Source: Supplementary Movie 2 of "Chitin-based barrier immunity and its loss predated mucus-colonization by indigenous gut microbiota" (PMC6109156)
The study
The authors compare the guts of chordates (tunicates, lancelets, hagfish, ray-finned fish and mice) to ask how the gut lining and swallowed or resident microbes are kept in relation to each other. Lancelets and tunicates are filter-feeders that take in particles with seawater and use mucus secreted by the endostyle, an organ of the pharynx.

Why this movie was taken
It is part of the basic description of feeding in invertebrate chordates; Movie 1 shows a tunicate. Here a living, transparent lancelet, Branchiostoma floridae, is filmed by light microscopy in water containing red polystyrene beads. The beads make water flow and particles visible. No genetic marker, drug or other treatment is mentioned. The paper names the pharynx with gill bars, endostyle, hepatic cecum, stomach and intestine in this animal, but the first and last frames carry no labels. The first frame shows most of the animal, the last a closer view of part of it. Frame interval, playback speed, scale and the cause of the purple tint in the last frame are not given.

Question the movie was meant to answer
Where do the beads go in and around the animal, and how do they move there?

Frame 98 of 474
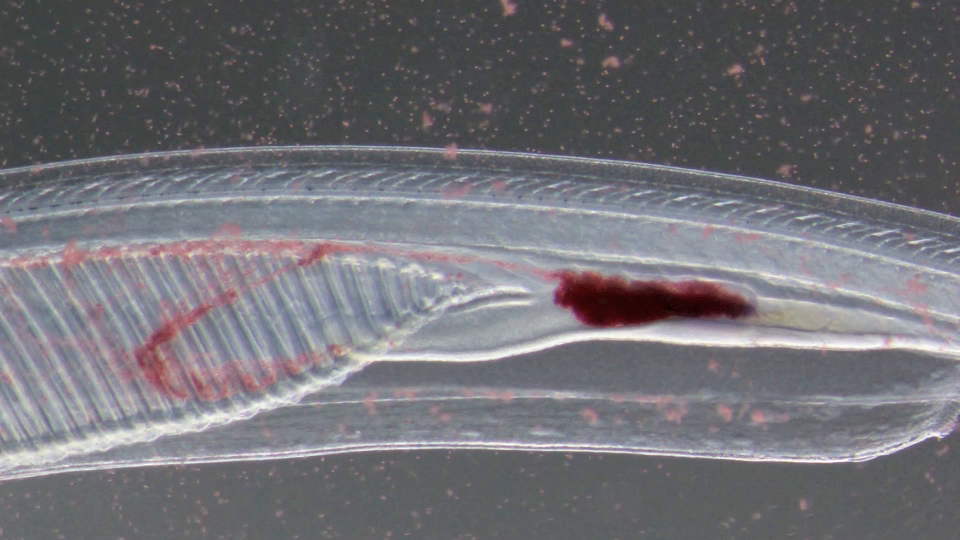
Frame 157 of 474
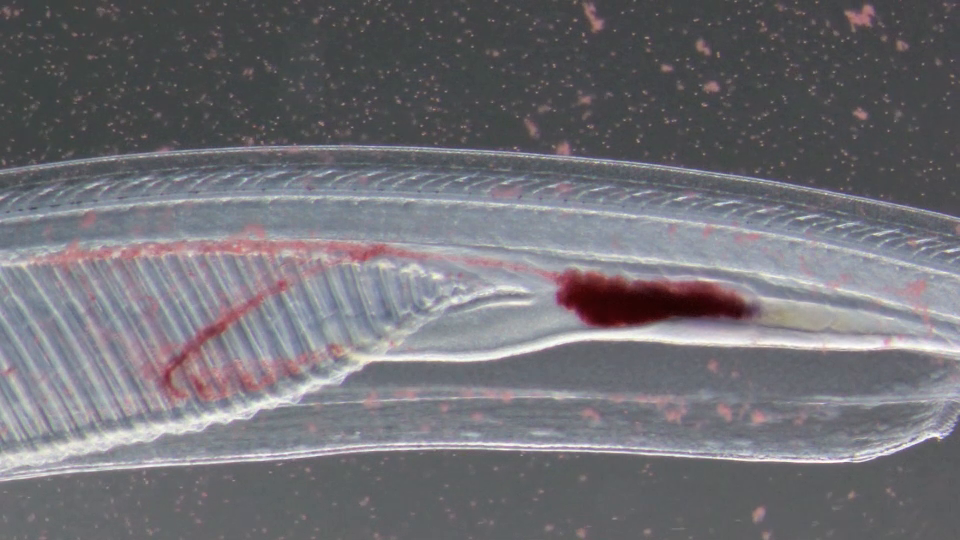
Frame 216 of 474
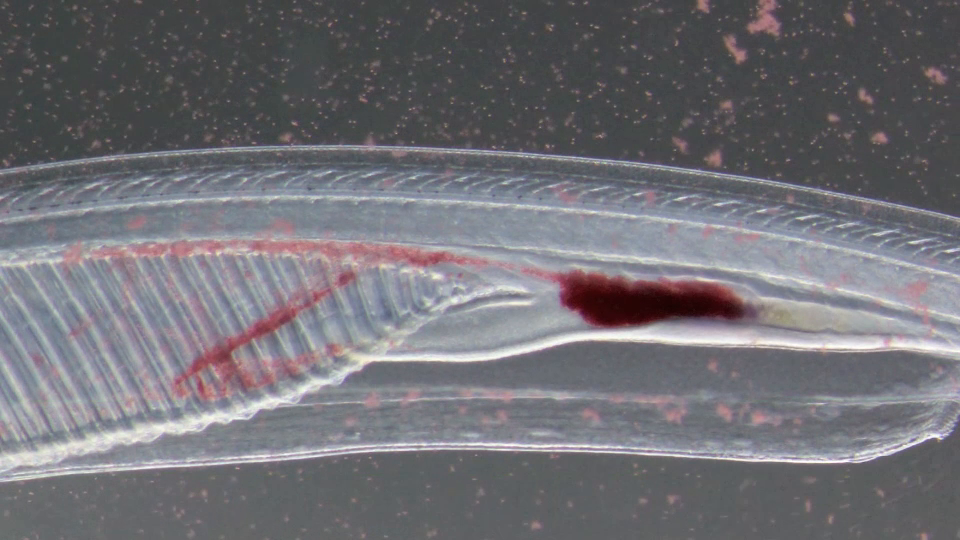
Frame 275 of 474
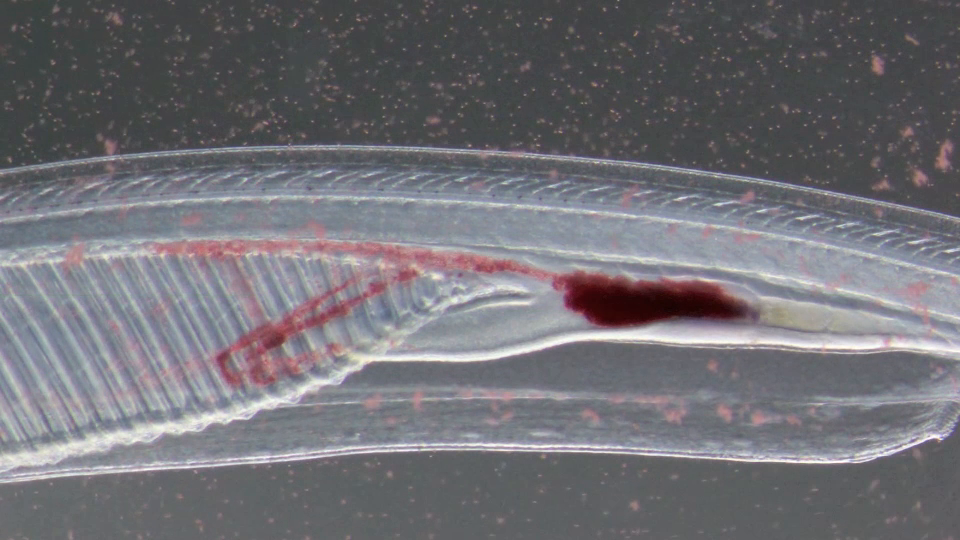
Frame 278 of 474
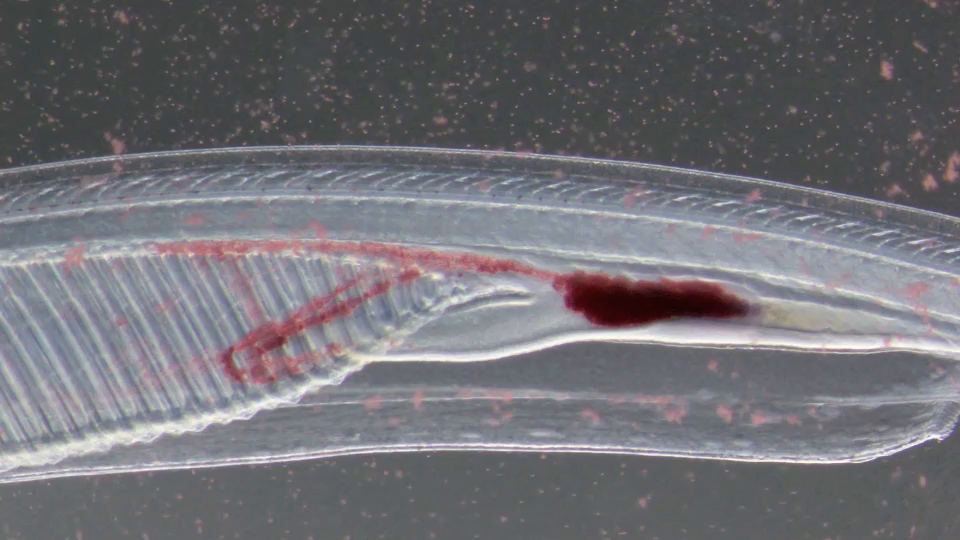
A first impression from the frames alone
The cord spins at its tail end but not visibly at its head end, and does not wind up. Seen: in frames 98-278 the rear tip of the mass swings repeatedly while the lobes on its broad front keep their outline. In frames 280-473 three bead patches turn about 14 times while the streaks on the axial strand ahead do not swing at that rate. Neither clip shows coiling, shortening or a growing phase lag between the turning patches. Established: cilia of the iliocolon ring are known to rotate the food cord in lancelets. Inference: if mucus makes the cord continuous, the difference in turning must be absorbed somewhere. Mucus could slip or flow at a shear zone, the front could be held by viscous or wall drag, or the thin strand could twist too close to its axis to be seen. A slip zone at the front of the ring would let the gut stir digesting food without twisting the mucus thread that feeds it.

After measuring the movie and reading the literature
Lancelet food turns behind, not in feeding thread
In two of two close-up clips of a living lancelet, the rear of the food mass turns or swings steadily while the food in front shows no movement at that rate; in one clip the change seems to be spread over a short stretch of gut, but a boundary that moves back and forth could look the same.

First, what could not be settled. Single beads cannot be followed around full circles, mucus and cilia are invisible, and the test for a smooth gradient gave mixed results. Only the contrast between front and rear is firm.

A lancelet feeds a mucus thread into a gut where the contents spin. If the rear turns and the front is held, the thread should wind up. The first reader noticed that it seems not to.

The contrast is there in 2 of 2 close-up clips, possibly of one animal. In the last clip the clumps make 14 turns at 13.7 displayed frames each, in a common phase within about 2 degrees, while the streaks ahead show nothing at that rate, where a quarter-pixel swing would have shown. In the middle clip the tip oscillates every 8 frames while the broad front carries no such signal down to a tenth of a pixel. Splices and duplicate frames do not explain this.

One correction is firm: full turning is already reached inside the tinted stretch, not only behind it. A second is tentative and rests on 1 of 2 clips. Over about 60 pixels the green-channel peak rate climbs from 0.020 to 0.074 turns per frame, with 5 of 8 positions at intermediate rates. Red, blue, upper and lower rows agree, and bead tracks cross one way at a slow rate there. But the chroma signal does not show it, the climb breaks down in the last third as a new lump enters, and off-cord tissue also shows a weak ranking, though never near full rate. In simulations a fixed or steadily moving step gave 0-2 intermediate positions and a ramp 2-6, but a step jittering back and forth gave 3-5. A smooth zone is therefore possible, not shown.

The best reading, inferred, is that incoming food slips or yields near the front of what is probably the ilio-colon ring, while the strand keeps sliding in. Whether it yields smoothly, slips at a moving plane, or is simply a row of separate clumps in fluid that turns less farther forward remains open. The reader's slip zone is one of these. Ciliary drive is assumed, not seen.

The source caption already says digesta begin to rotate as a mass on entering the ilio-colon; Supp. Fig. 2e, Fig. 5 and Fig. 7 show no rotation. The nearest mechanism opened is the mollusc crystalline style. What remains new is a rate profile and a stated lack of winding in this movie; old ilio-colon papers could not be read. Sparse beads filmed fast along the front of the ring would decide.

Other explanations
1. Sharp slip plane whose position jitters: gives 3-5 of 8 intermediate positions in synthetics, like the data (4-6 in the channels and row halves that show it). A fixed or steadily moving step gives 0-2 and fits badly. One-way bead tracks at a steady slow rate at x=300-312 count against it. About 0.25; it is part of the 0.65 for slip or yield.
2. Separate clumps in gut fluid whose rotation fades ahead of the driven region, with no continuous thread. For: beads are patchy, mucus is transparent, loose beads lie beside the strand. Against: a thin line links streak and knot. About 0.25.
3. Strand turns at full rate but too axially to see. Against: quarter-pixel limit on uneven streaks in clip 3, tenth-pixel limit on the mass outline in clip 2. About 0.03.
4. Rocking instead of rotation. Against in clip 3: one-way tracks and directional asymmetry at x=300-336. Sharpness on up and down passes of the clumps was inconclusive. Open for the clip 2 tip. About 0.05.
5. Splice, drift or duplicate-frame artefact. Against: tissue beside the cord does not carry the signal at comparable strength. About 0.02.

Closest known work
Nearest for the animal: PMC6109156 (source, opened by keyword): rotation of digesta as a mass begins in the ilio-colon. Left as new: rate against position, the absence of that rate in the incoming thread, and no growing phase lag.
Nearest for the mechanism: PMC13682894 (mollusc crystalline style, opened): cilia-driven rod that pulls in mucus-bound food, with rotation-rate time series. Different: molluscs, secreted rod, no rate-versus-position in the portion read (first 12,000 characters).
PMC6015868 (amphioxus digestion, keyword), PMC10506793 (amphioxus review, keyword), PMC8107275 (anatomy ontology, keyword): no passage on rotation found.
From memory, unread: 1930s work on the amphioxus ilio-colon ring describes rotation of the food cord and may already treat how rotation passes forward.

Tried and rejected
- 'Turning only behind the tint': replaced; full rate is reached inside it.
- Growing phase lag: not found.
- Gradient in clip 2: not found; weak unreliable low-frequency peaks at x=640-680.
- Rank correlation as proof of a gradient: rejected, since off-cord rows also reach 0.75 and 0.62 and a jittering step reaches up to 1.0.
- Gradient in chroma (0.10) and in the last third (-0.29): failed.
- Rotation versus rocking from sharpness: inconclusive.
- Clip 1: too low magnification, no clear gut rotation.
- Tunicate movie as control: not usable.
- First spectral map ran out of memory, redone.

